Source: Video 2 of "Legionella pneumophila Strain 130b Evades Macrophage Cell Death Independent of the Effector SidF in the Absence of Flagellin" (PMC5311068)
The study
The authors use live-cell imaging of mouse bone marrow-derived macrophages, with bacterial and host mutants, to test which cell death pathways operate during infection with L. pneumophila strain 130b and what the bacterial effector SidF does.

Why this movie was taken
It is one of three caspase movies, alongside macrophages treated with cycloheximide (Video 1) or infected with wild-type bacteria (Video 3). Here macrophages are infected with ΔflaA L. pneumophila, which lacks flagellin; infections were usually at 10 bacteria per cell. Single panel, bright field merged with fluorescence: TMRM (red) is taken up by mitochondria that have a membrane potential; Draq7 (blue) stains DNA of cells whose plasma membrane has become permeable; a fluorescent substrate (green) reports caspase-3/7 activity. The bacteria carry no described label. Epifluorescence, 10x objective, one image every 60 min; printed clock 0 to 71 hours; scale bar 20 µm. The frames do not print the treatment; it is taken from the caption and file number.

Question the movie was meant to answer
Do infected macrophages lose mitochondrial signal, become permeable or activate caspase-3/7, and when and in how many cells does each occur?

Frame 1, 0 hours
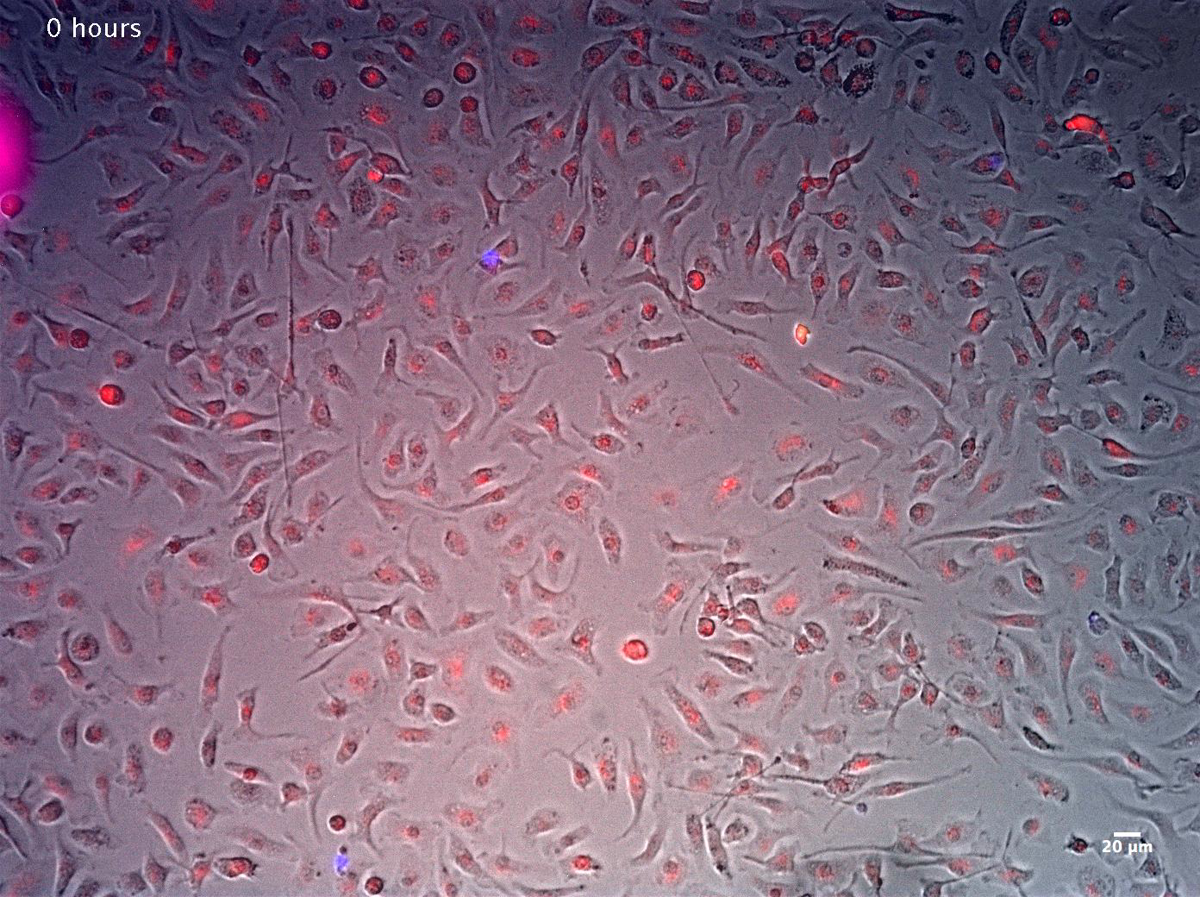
Bone marrow-derived macrophages engulf bacteria and normally destroy them in lysosomes, but *Legionella* uses its Dot/Icm secretion system to inject effectors that turn the phagosome into a vacuole where it can replicate. In other work, flagellin reaching the cytosol is sensed by NAIP5/NLRC4, which activates caspase-1 and causes rapid lytic death (pyroptosis). Bacteria lacking flaA escape that sensor, so this infection asks whether the host cell survives long enough to support replication, and which death route, if any, eventually ends it. Caspase-3/7 activity before permeability would favour apoptosis; Draq7 entry without it would favour lysis.

At the start the population is alive and energised. Several hundred macrophages are attached and spread, many spindle-shaped with long processes, and most hold TMRM around the nucleus, so their mitochondria are polarised. A few rounded cells hold brighter TMRM, perhaps because they are thicker or loosely attached. Draq7 marks only about four cells or remnants, a low background of death probably from plating or handling. Caspase-3/7 activity is essentially absent; one compact, refractile cell may combine substrate signal with TMRM, but this is uncertain. Individual bacteria cannot be made out, so infection of any given cell is assumed.

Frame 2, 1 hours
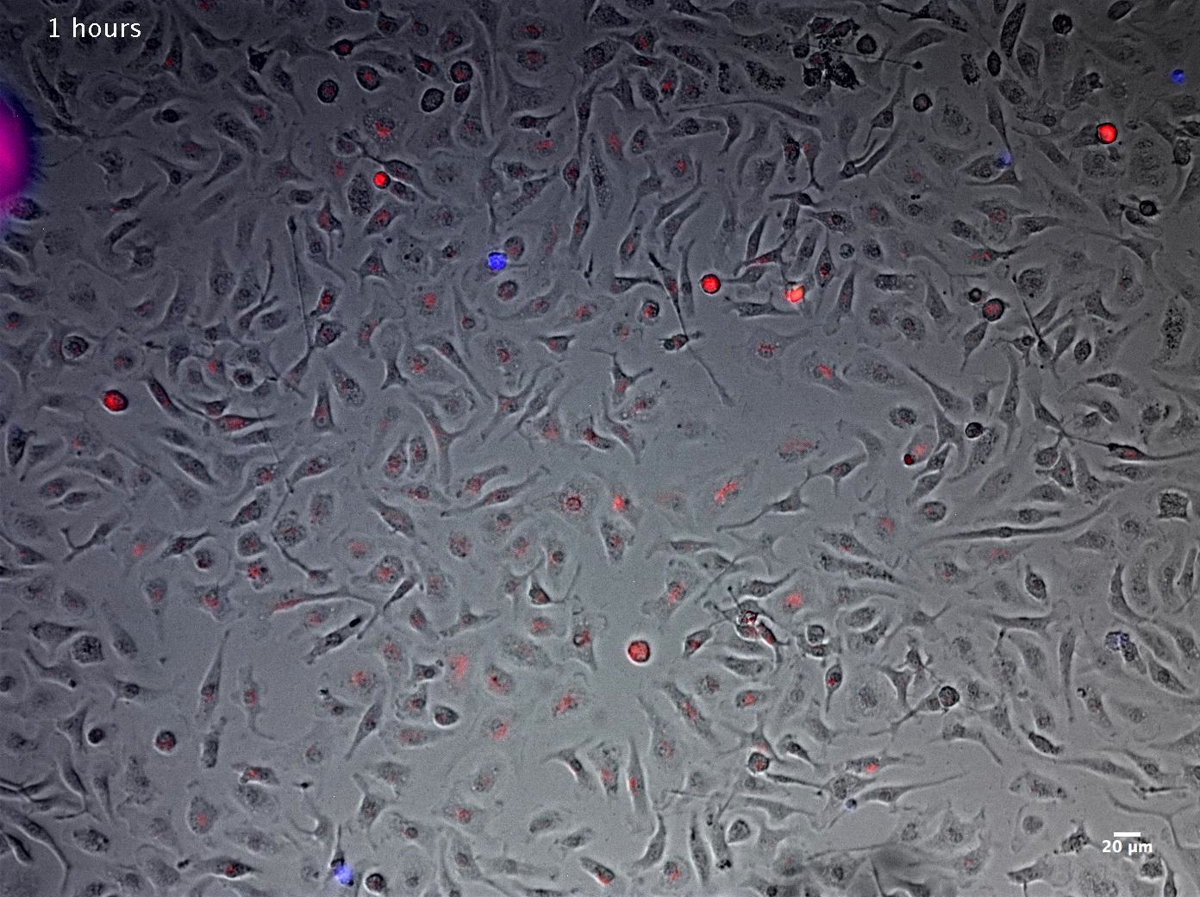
The macrophages remain attached, spread and motile through the first hour, with no wave of rounding or lysis. Many have changed outline or shifted their processes, which takes a working cytoskeleton and ATP. Draq7 still marks only a handful of cells or remnants, mostly those already permeable at the start plus about one more near the edge of the field. The companion wild-type infection, whose bacteria carry flagellin, is equally quiet at one hour, so this calm cannot yet be credited to the missing flagellin.

TMRM is dimmer in most cells, yet it still sits around the nucleus in many, and a few rounded cells stay bright. The cell-free background dimmed too, and the cycloheximide and wild-type movies dim at the same hour, so dye equilibration or an exposure change is more likely than mass depolarisation.

Caspase-3/7 activity is not evident. The compact refractile cell flagged earlier, if it is the bright one now nearby, shows TMRM without clear substrate signal, so its apparent activity was probably not real.

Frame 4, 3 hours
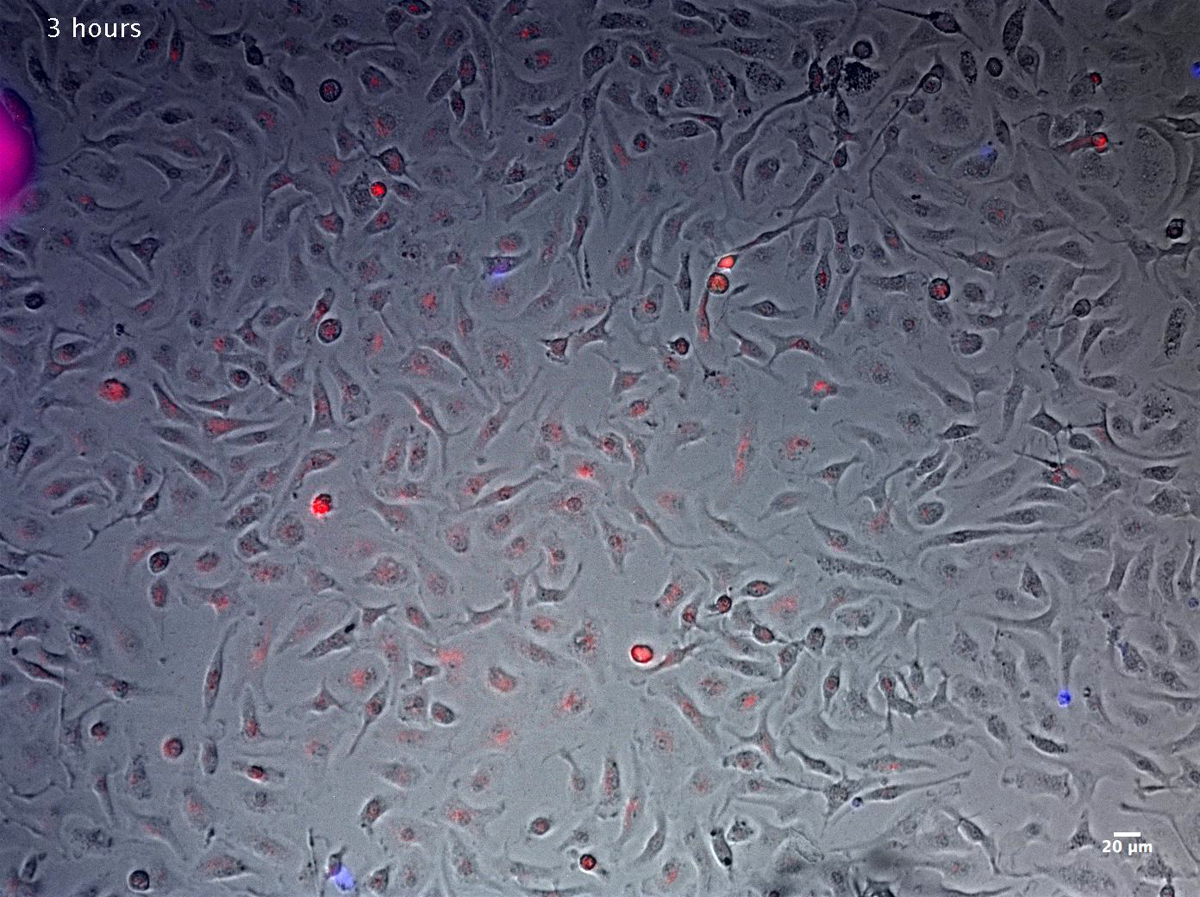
The macrophages are still coping with the challenge at 3 hours: most remain attached, keep reshaping their processes and show no wave of lysis. TMRM fades further at 2 hours, then returns around the nucleus in many cells by 3 hours. The cycloheximide and wild-type movies dip and recover at the same hours, so the dimming came from imaging or dye loading rather than from mass depolarisation.

Rounding is not a commitment to death here. One rounded, TMRM-bright cell becomes irregular and then elongated, and another appears to flatten, its signal spreading out as a thinner cell would show it. Another cell stays rounded and brightens.

Draq7 gains only one compact new spot, either a newly permeable cell or drifting debris. An older Draq7-positive body becomes dimmer and now appears to lie within or against a spread macrophage; engulfment of the corpse is possible but unproven. Caspase-3/7 activity remains undetectable, so neither apoptosis nor widespread lytic death has begun. The companion wild-type infection shows no lytic wave by this time either, so the delay does not by itself reveal an effect of missing flagellin.

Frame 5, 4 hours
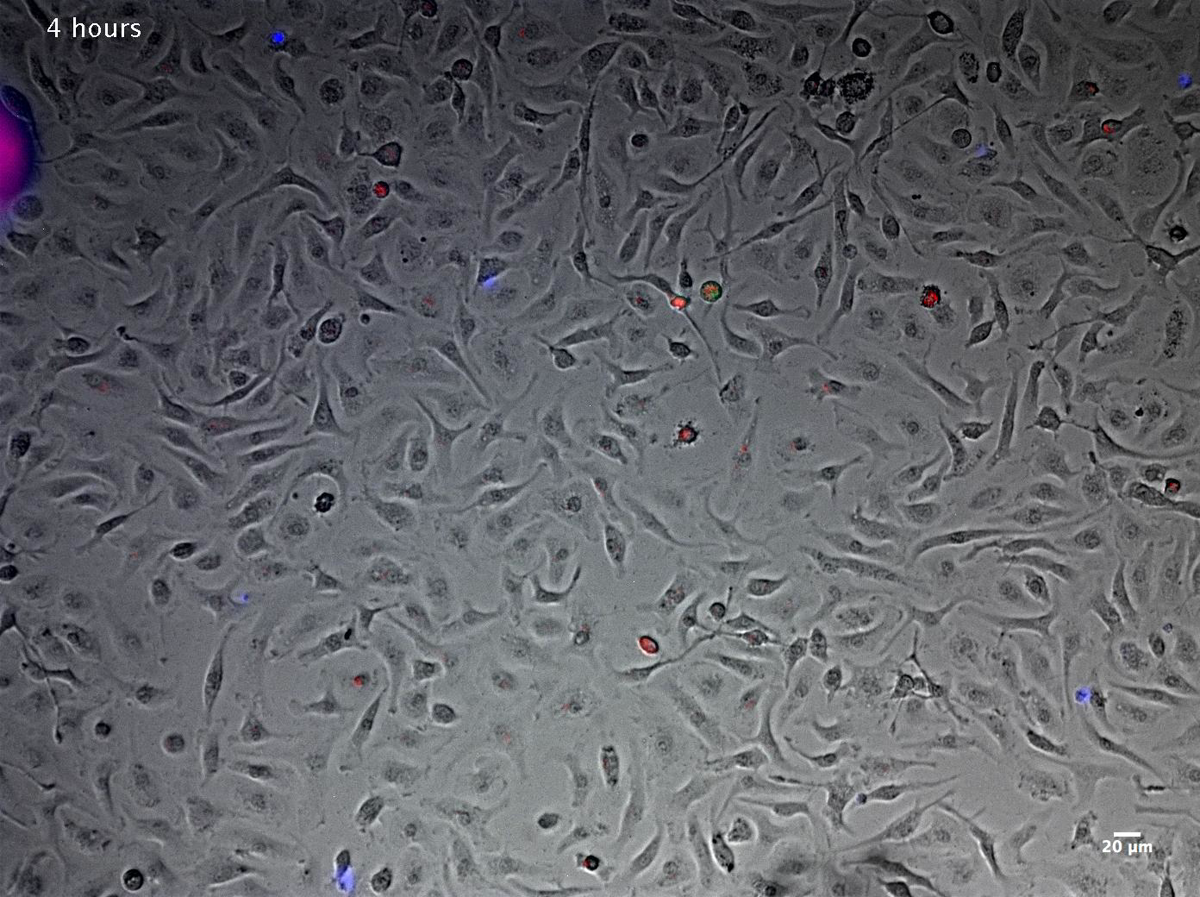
A few macrophages now look as if they are entering individual death programmes, while the population stays attached and spread. One rounded cell, probably the TMRM-bright one seen beside an elongating neighbour at 3 hours, now shows caspase-3/7 substrate signal along with some TMRM and no Draq7. If the signal persists, this is the first convincing sign of apoptosis: executioner caspases active while the membrane is intact and some mitochondria remain polarised.

Elsewhere, a smooth rounded cell has become knobbly, which suggests blebbing from actomyosin contraction, yet it keeps TMRM and excludes Draq7. Another rounded cell, bright at 3 hours, is now dark and knobbly with almost no TMRM and no Draq7, so it may have depolarised before its membrane failed. Neither shows substrate signal.

TMRM also drops across most spread cells, but the background darkens too, so mass depolarisation is not supported. Draq7 adds about two spots, one compact and bright. Nothing ties these few cells to infection specifically.

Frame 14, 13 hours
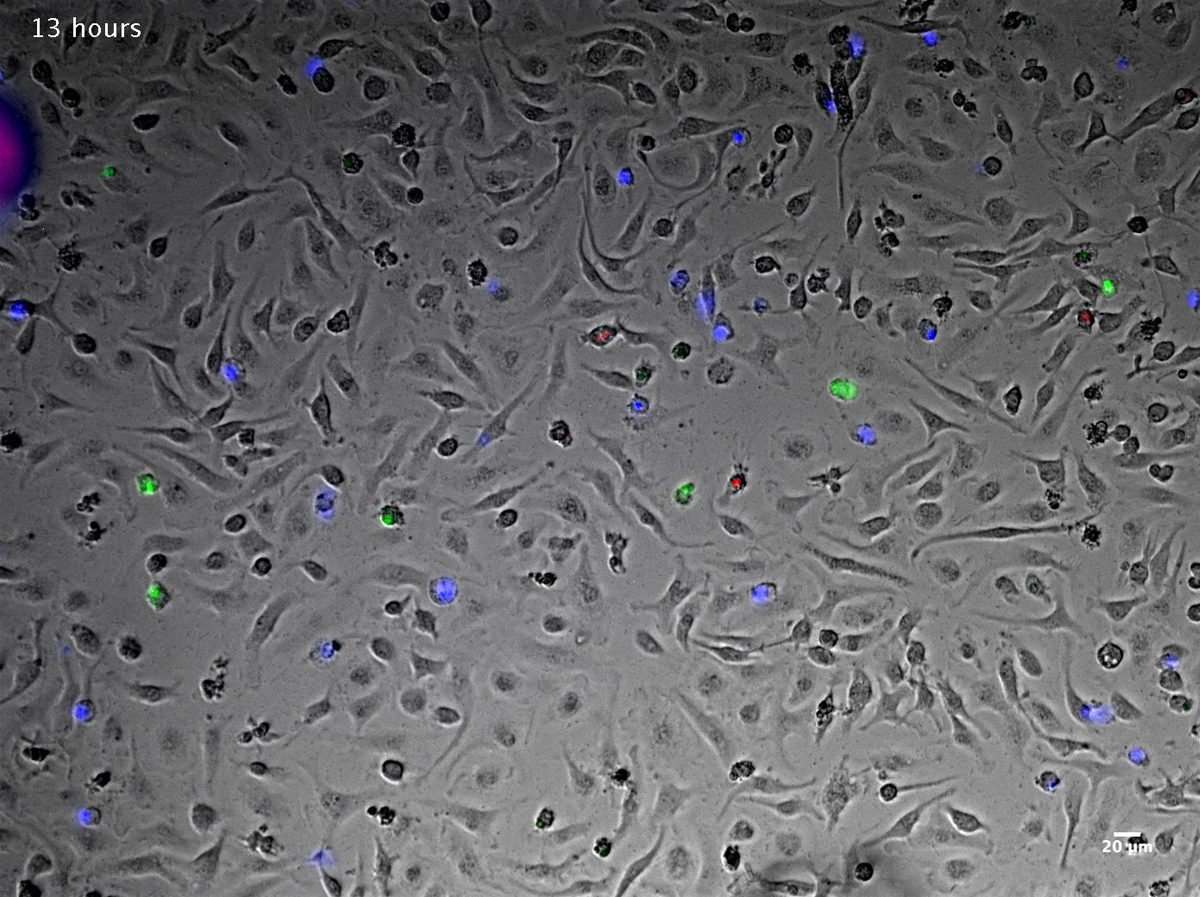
The macrophages are now dying one by one, along two visibly different routes. The commoner route so far looks lytic: at least seven attached, unblebbed macrophages become pale, flattened ghosts with a compact Draq7-marked nucleus within a single hour, and nearly all show no caspase-3/7 signal before or during it. Of 13 newly permeable bodies that could be followed between 5 and 12 hours, about ten lacked a clear caspase phase. In other work, caspase-11 drives flagellin-independent inflammasome signalling in mouse macrophages (PMC4829591), so pyroptosis is a candidate, but nothing here reports it.

The other route is apoptotic. A dark, knobbly cell, probably the TMRM-poor one noted at 4 hours, shows strong caspase-3/7 signal at 5 and 6 hours, fades at 7 and keeps only Draq7 from 8 on. The substrate-positive cell of 4 hours is probably Draq7-positive by 5. Other knobbly cells follow, usually within a few hours, as in secondary necrosis. The reporter may leak out, or Draq7 may mask it on DNA.

Roughly ten cells carry caspase signal at 13 hours and Draq7 marks about 30. Most macrophages stay spread and motile with almost no visible TMRM, so dye or display loss remains likelier than mass depolarisation. Infection per cell remains unknown.

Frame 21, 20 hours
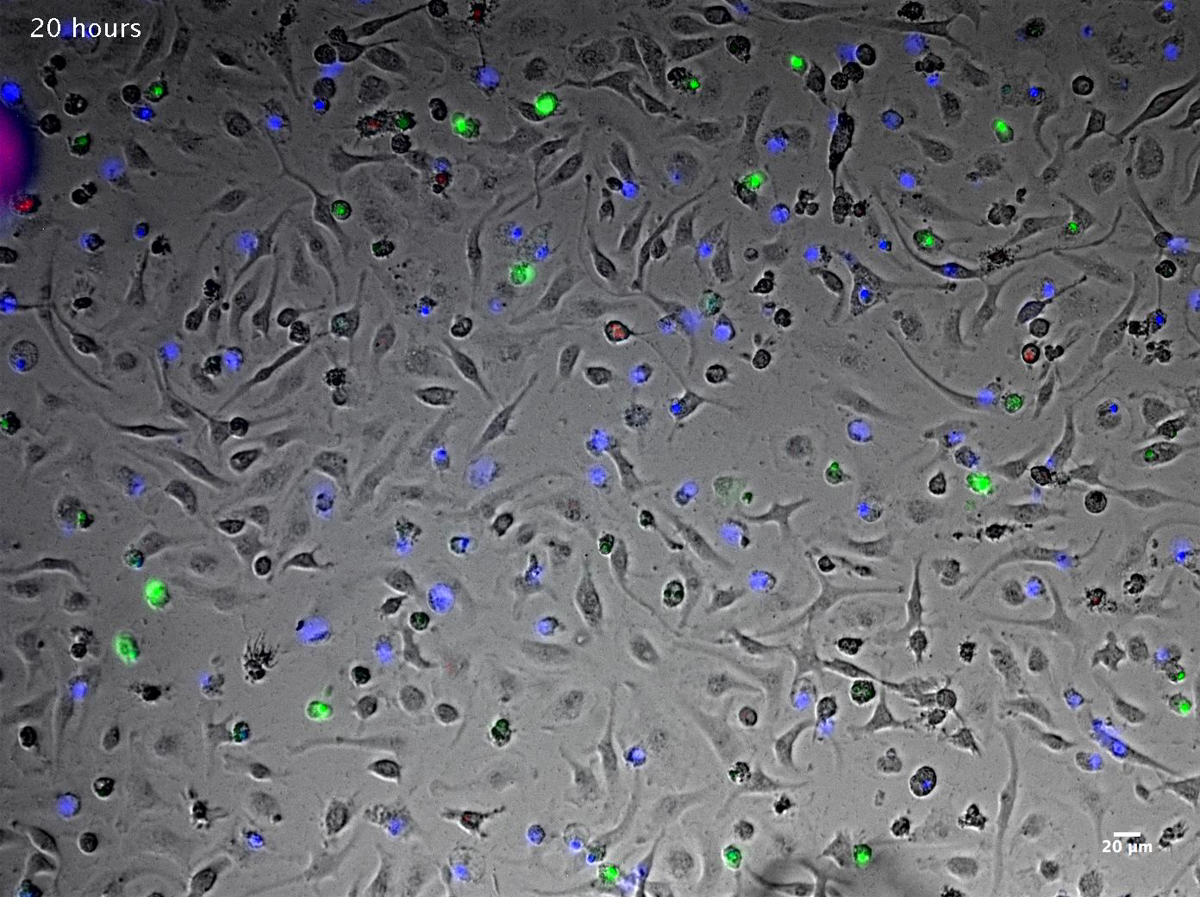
Death is accelerating along both routes: Draq7-marked bodies rise from about 30 to about 100, and around 30 cells show caspase-3/7 signal at 20 hours, against ten at 13. Most new permeability still comes without detected caspase activity. Of 45 followed Draq7 entries from 14 to 20 hours, 28 had no clear prior signal, and at least 15 of those were unblebbed, attached macrophages that became pale ghosts with a compact stained nucleus in one hour. Under cycloheximide in the companion movie, 26 of 28 entries over the same hours carried signal, so the reporter would have shown apoptosis had it been usual here. Lysis of a pyroptosis-like kind is likelier for these cells, though very brief caspase activity could be missed.

Other cells take the apoptotic order: blebbing, substrate signal, sometimes a glowing bubble, then Draq7 one to a few hours later. One holds caspase signal from 13 to 20 hours without Draq7, so time to membrane failure varies widely. In dendritic cells, bacterial effectors that block host translation deplete MCL-1 and cause apoptosis, but macrophages hold more of it (PMC12239575), and nothing here tests that.

Some Draq7 bodies lie within or against spread macrophages, so survivors may be engulfing corpses. Most macrophages remain spread. One retains TMRM throughout and rounds at 20 hours.

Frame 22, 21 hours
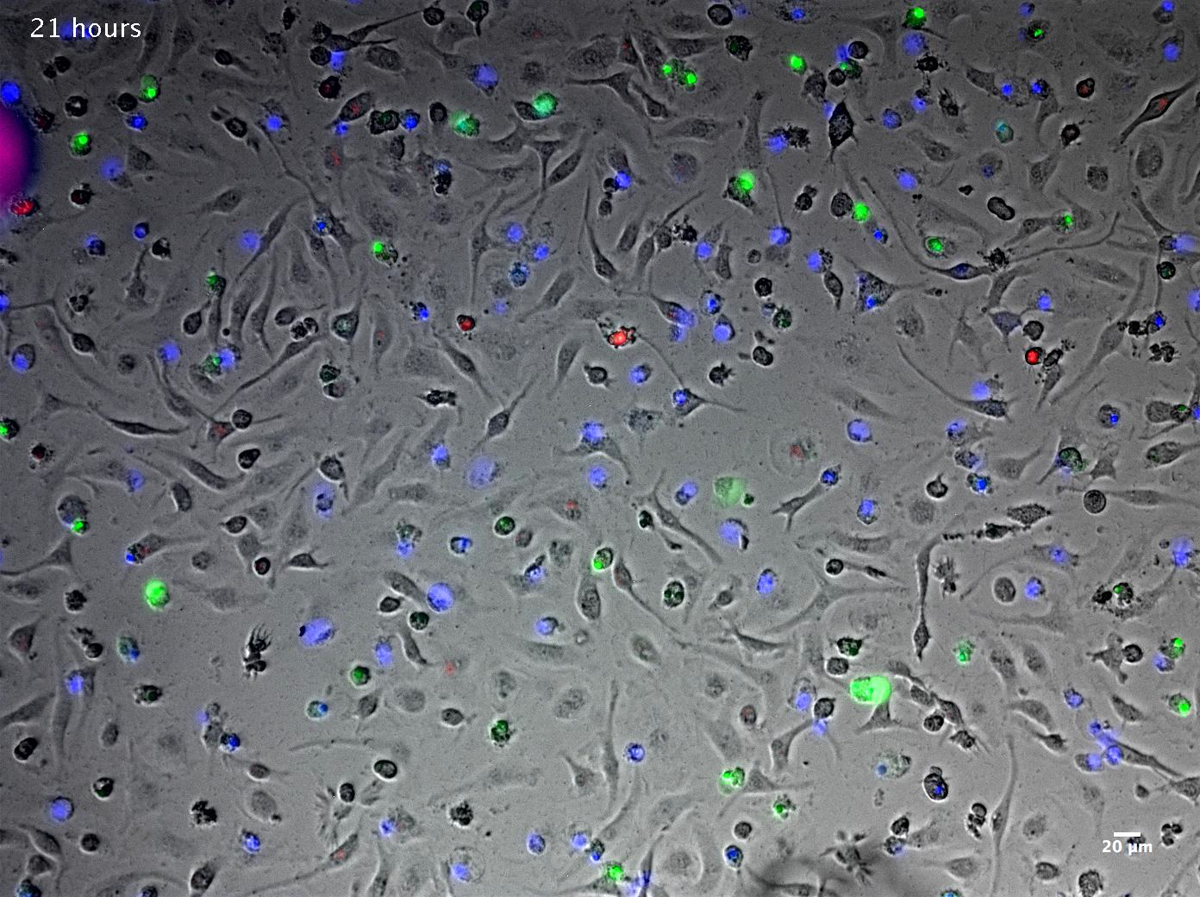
Macrophages keep entering apoptosis one at a time, with new caspase-positive cells roughly replacing those that become permeable. One knobbly cell without signal at 20 hours is caspase-3/7-positive at 21, so blebbing again comes before detectable substrate cleavage. A dark rounded cell with weak signal now glows strongly and looks ballooned, without clear Draq7. Rapid caspase amplification followed by swelling is plausible, although out-of-focus glow may exaggerate its size. At least four previously caspase-positive cells now admit Draq7, some with residual substrate signal, supporting secondary necrosis.

Direct lysis continues beside it. A pale lobed cell turns into a ghost, gaining faint Draq7 and substrate signal together, and a spread cell with only a faint nuclear trace of substrate an hour ago is now Draq7-positive; hourly sampling cannot order the steps.

The TMRM-retaining cell that rounded at 20 hours is now blebbed and brighter, without caspase signal or Draq7, so it changes shape while still polarised. Another knobbly cell probably loses TMRM as it gains caspase signal, consistent with, but not proving, mitochondrial permeabilisation. Faint TMRM reappears in several other cells, including spread ones, further weakening the case for earlier mass depolarisation. Most macrophages remain spread.

